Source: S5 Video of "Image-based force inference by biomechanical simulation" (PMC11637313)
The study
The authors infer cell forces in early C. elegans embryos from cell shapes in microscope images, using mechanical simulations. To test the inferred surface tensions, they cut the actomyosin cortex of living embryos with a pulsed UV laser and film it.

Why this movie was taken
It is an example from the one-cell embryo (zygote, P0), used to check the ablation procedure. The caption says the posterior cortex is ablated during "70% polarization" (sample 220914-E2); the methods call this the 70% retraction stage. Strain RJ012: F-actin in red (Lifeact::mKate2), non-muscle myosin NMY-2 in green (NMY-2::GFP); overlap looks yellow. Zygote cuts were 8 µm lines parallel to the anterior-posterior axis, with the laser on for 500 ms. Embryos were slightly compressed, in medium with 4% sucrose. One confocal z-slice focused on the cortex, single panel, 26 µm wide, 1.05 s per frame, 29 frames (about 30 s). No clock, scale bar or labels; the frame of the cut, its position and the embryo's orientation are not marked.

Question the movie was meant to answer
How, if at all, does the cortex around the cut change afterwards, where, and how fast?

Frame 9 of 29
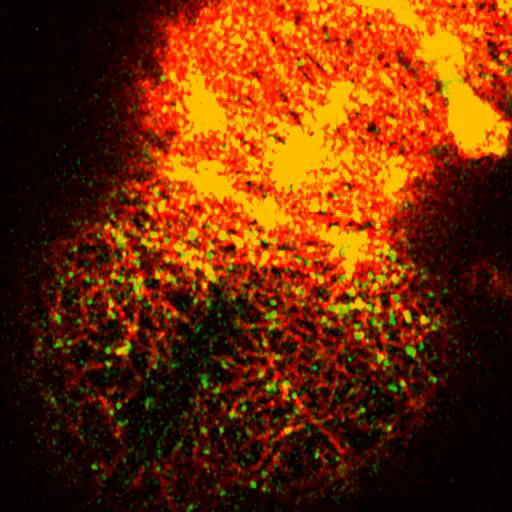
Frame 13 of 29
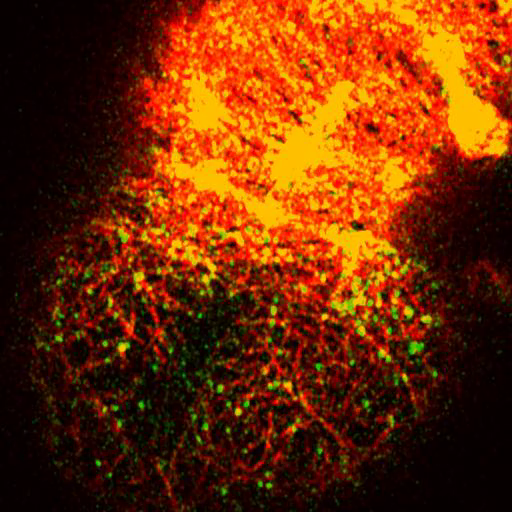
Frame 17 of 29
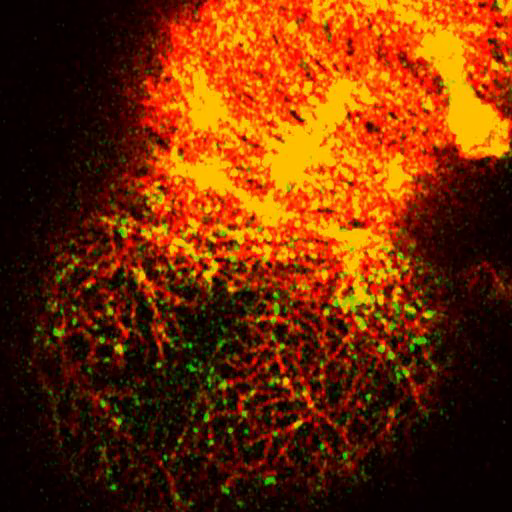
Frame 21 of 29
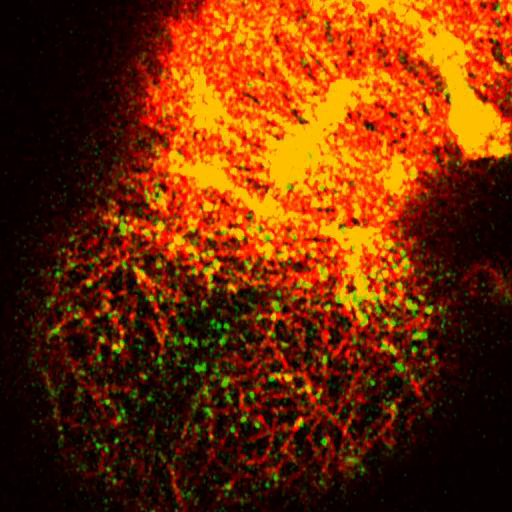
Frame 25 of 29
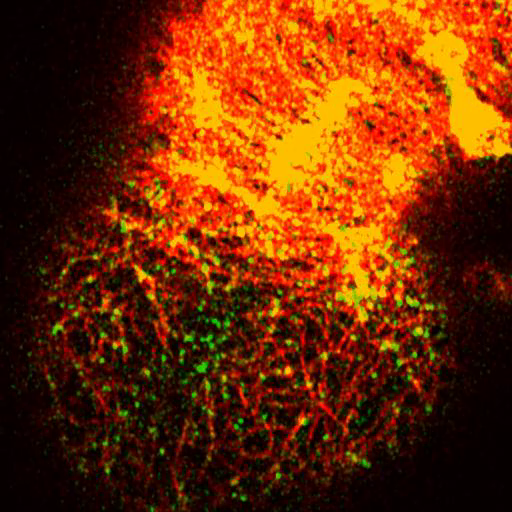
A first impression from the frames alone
NMY-2 returns to the wound well ahead of F-actin, as bright puncta in an actin-poor bed. Seen: faint NMY-2 speckle appears first, clear puncta by about frame 18, then a persistent patch about 3 µm wide at frames 25-29. By my notes, mean NMY-2 is back to its pre-cut level at the end, while Lifeact is near 40%. Puncta brighten in place, then drift anteriorly with the surrounding cortex. Known: myosin minifilaments normally bind actin, so actin would be expected to return first or together. Inference: local RhoA or calcium signalling may assemble minifilaments at the membrane or on sparse actin below detection. The companion anterior cut shows the same order. Lifeact bleaching or weak Lifeact binding to new actin could exaggerate the lag.

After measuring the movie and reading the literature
Myosin refills one cut before labelled actin
In one one-cell worm embryo, spots of the motor protein myosin refilled the front part of a laser cut in the rear cortex within about 17–25 seconds while the actin label stayed low, but the laser pulse also dimmed the actin label well beyond the cut and only three of five filmed cuts show this order, so whether actin itself lags is untested.

What cannot be settled comes first. No movie here has a second actin probe, a bleach-only pulse or a RhoA or calcium reporter, so the cause of the order is untested. The order itself is not general: myosin leads in 3 of 5 cuts, one embryo each, while in AB red is slightly ahead and in ABpr the two are indistinguishable.

In the posterior zygote cut the first reader saw something real. Mean NMY-2 in the gap goes 37 -> 14 -> 37.6, and Lifeact 108 -> 24 -> 46. Green leads red in 7 of 8 blocks along the cut (difference 0.81, CI 0.31–1.34). Yet only 3 of 8 blocks regain their pre-cut green: the anterior part overshoots (39.0 to 44.6) and the posterior part stops at 19.7 of 32.7. Anterior puncta density goes from 1.0 to about 0.3, then 1.46 per µm². Of 19 puncta tracks ending there, 13 are first detected inside the gap and 6 are not; most move anteriorly as the neighbouring cortex does. The threshold and linking were not tested against a null.

The actin half is less secure. In 5 of 5 movies the pulse removes red over a wider band than green. The filament pattern there stays recognisable but dimmer (r 0.70–0.81 against 0.52–0.58 in the cut), as bleaching would give. Flank referencing raises red recovery from 0.24 to 0.41 here and from 0.31 to 0.65 in P0-A.

Several measurements go against that reading. Green still leads after referencing. In the posterior cut, contrast beside the wound fell more than brightness, 0.40 against 0.54. The dim band barely refills in 25–46 s. AB and ABpr have strong halos without a myosin lead. Real actin thinning or delay remains possible.

In P0-A and ABpl, wound edges converge and flank myosin falls as the centre rises, so myosin may be carried in. In the posterior cut halo myosin ends higher, which favours local assembly, though a second flank measure is flat to slightly lower.

The paper uses these movies for recoil speed and requires repair without plotting it in the text and figures seen. The nearest paper opened, from the same group, reports repair in about 25 s without comparing markers in the passages read. In Dictyostelium, myosin reappears evenly in a wound, with the opposite order. What is left as new is a description from one embryo.

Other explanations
(1) Real actin lag, myosin assembling first on sparse actin or at the membrane through RhoA or calcium (~15%). For: points (a)–(c); 13 of 19 puncta first detected inside. Against: absent in 2 of 5 movies; only one actin probe; faint red structure does return in the gap; RhoA and calcium unmeasured.
(2) Flank cortex with dimmed red but intact NMY-2 slides in (~15% in P0-P; likely the main contributor in P0-A and ABpl). For: in those two the edges converge (kymographs) while flank green falls (0.97->0.72; 0.77->0.59) and core green rises; in P0-P 6 of 19 tracks are not first detected inside. Flank green also falls in AB (0.88->0.68), where there is no green lead. Against in P0-P: halo green ends higher (0.86, dip to 0.70, then 1.12), gap narrows little. In another P0-P flank measure green stays slightly below pre-cut (30.7->28.0 left, 29.5->28.9 right), so this is not decisive.
(3) Chance pulse of normal NMY-2 foci next to the myosin-rich anterior cap, or focus change (~10%). One embryo cannot exclude it.

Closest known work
All opened papers were read by keyword passages only. Nearest: PMC8484649 (opened): same group and strain RJ012, 355 nm cuts in E/MS, cut 'repaired' after ±25 s. Same: cut and repair time. Different: cell, and no comparison of NMY-2 with F-actin return in the passages read. PMC8156316 (opened): Dictyostelium; actin accumulates, myosin II disappears then reappears 'evenly in the dark spot'. Same: return not always from the edge. Different: opposite order. PMC9497110 (opened): review; Rho GTPases recruit actin and an actomyosin ring to wounds; nothing seen on the zygote. PMC5354522 (opened): NMY-2 foci under RhoA in the zygote; no wound order seen. PMC13630317 (opened): cites zygote ablations, no repair order seen. PMC4197445 and PMC6636100: abstracts only. Mayer 2010 and Saha 2016 not opened and may show this recovery. Left as new: a two-colour description of refilling in a zygote cut, with an anterior NMY-2 overshoot in one embryo.

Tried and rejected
Generality: rejected, 3 of 5 movies. Filament loss as cause of the red halo: not favoured by texture matching but not excluded (the first version, in a check, gave kymographs but no texture result). Inward sliding as the main route in P0-P: not favoured, not excluded. Not run: false-link null for puncta tracks, CI on flank-referenced recovery. Not possible here: second actin probe, bleach-only control, focus test, RhoA/calcium. Order of work: the paper was opened alongside the first five-movie comparison and before the texture, tracking and bootstrap tests. Last literature search was refused for quota.

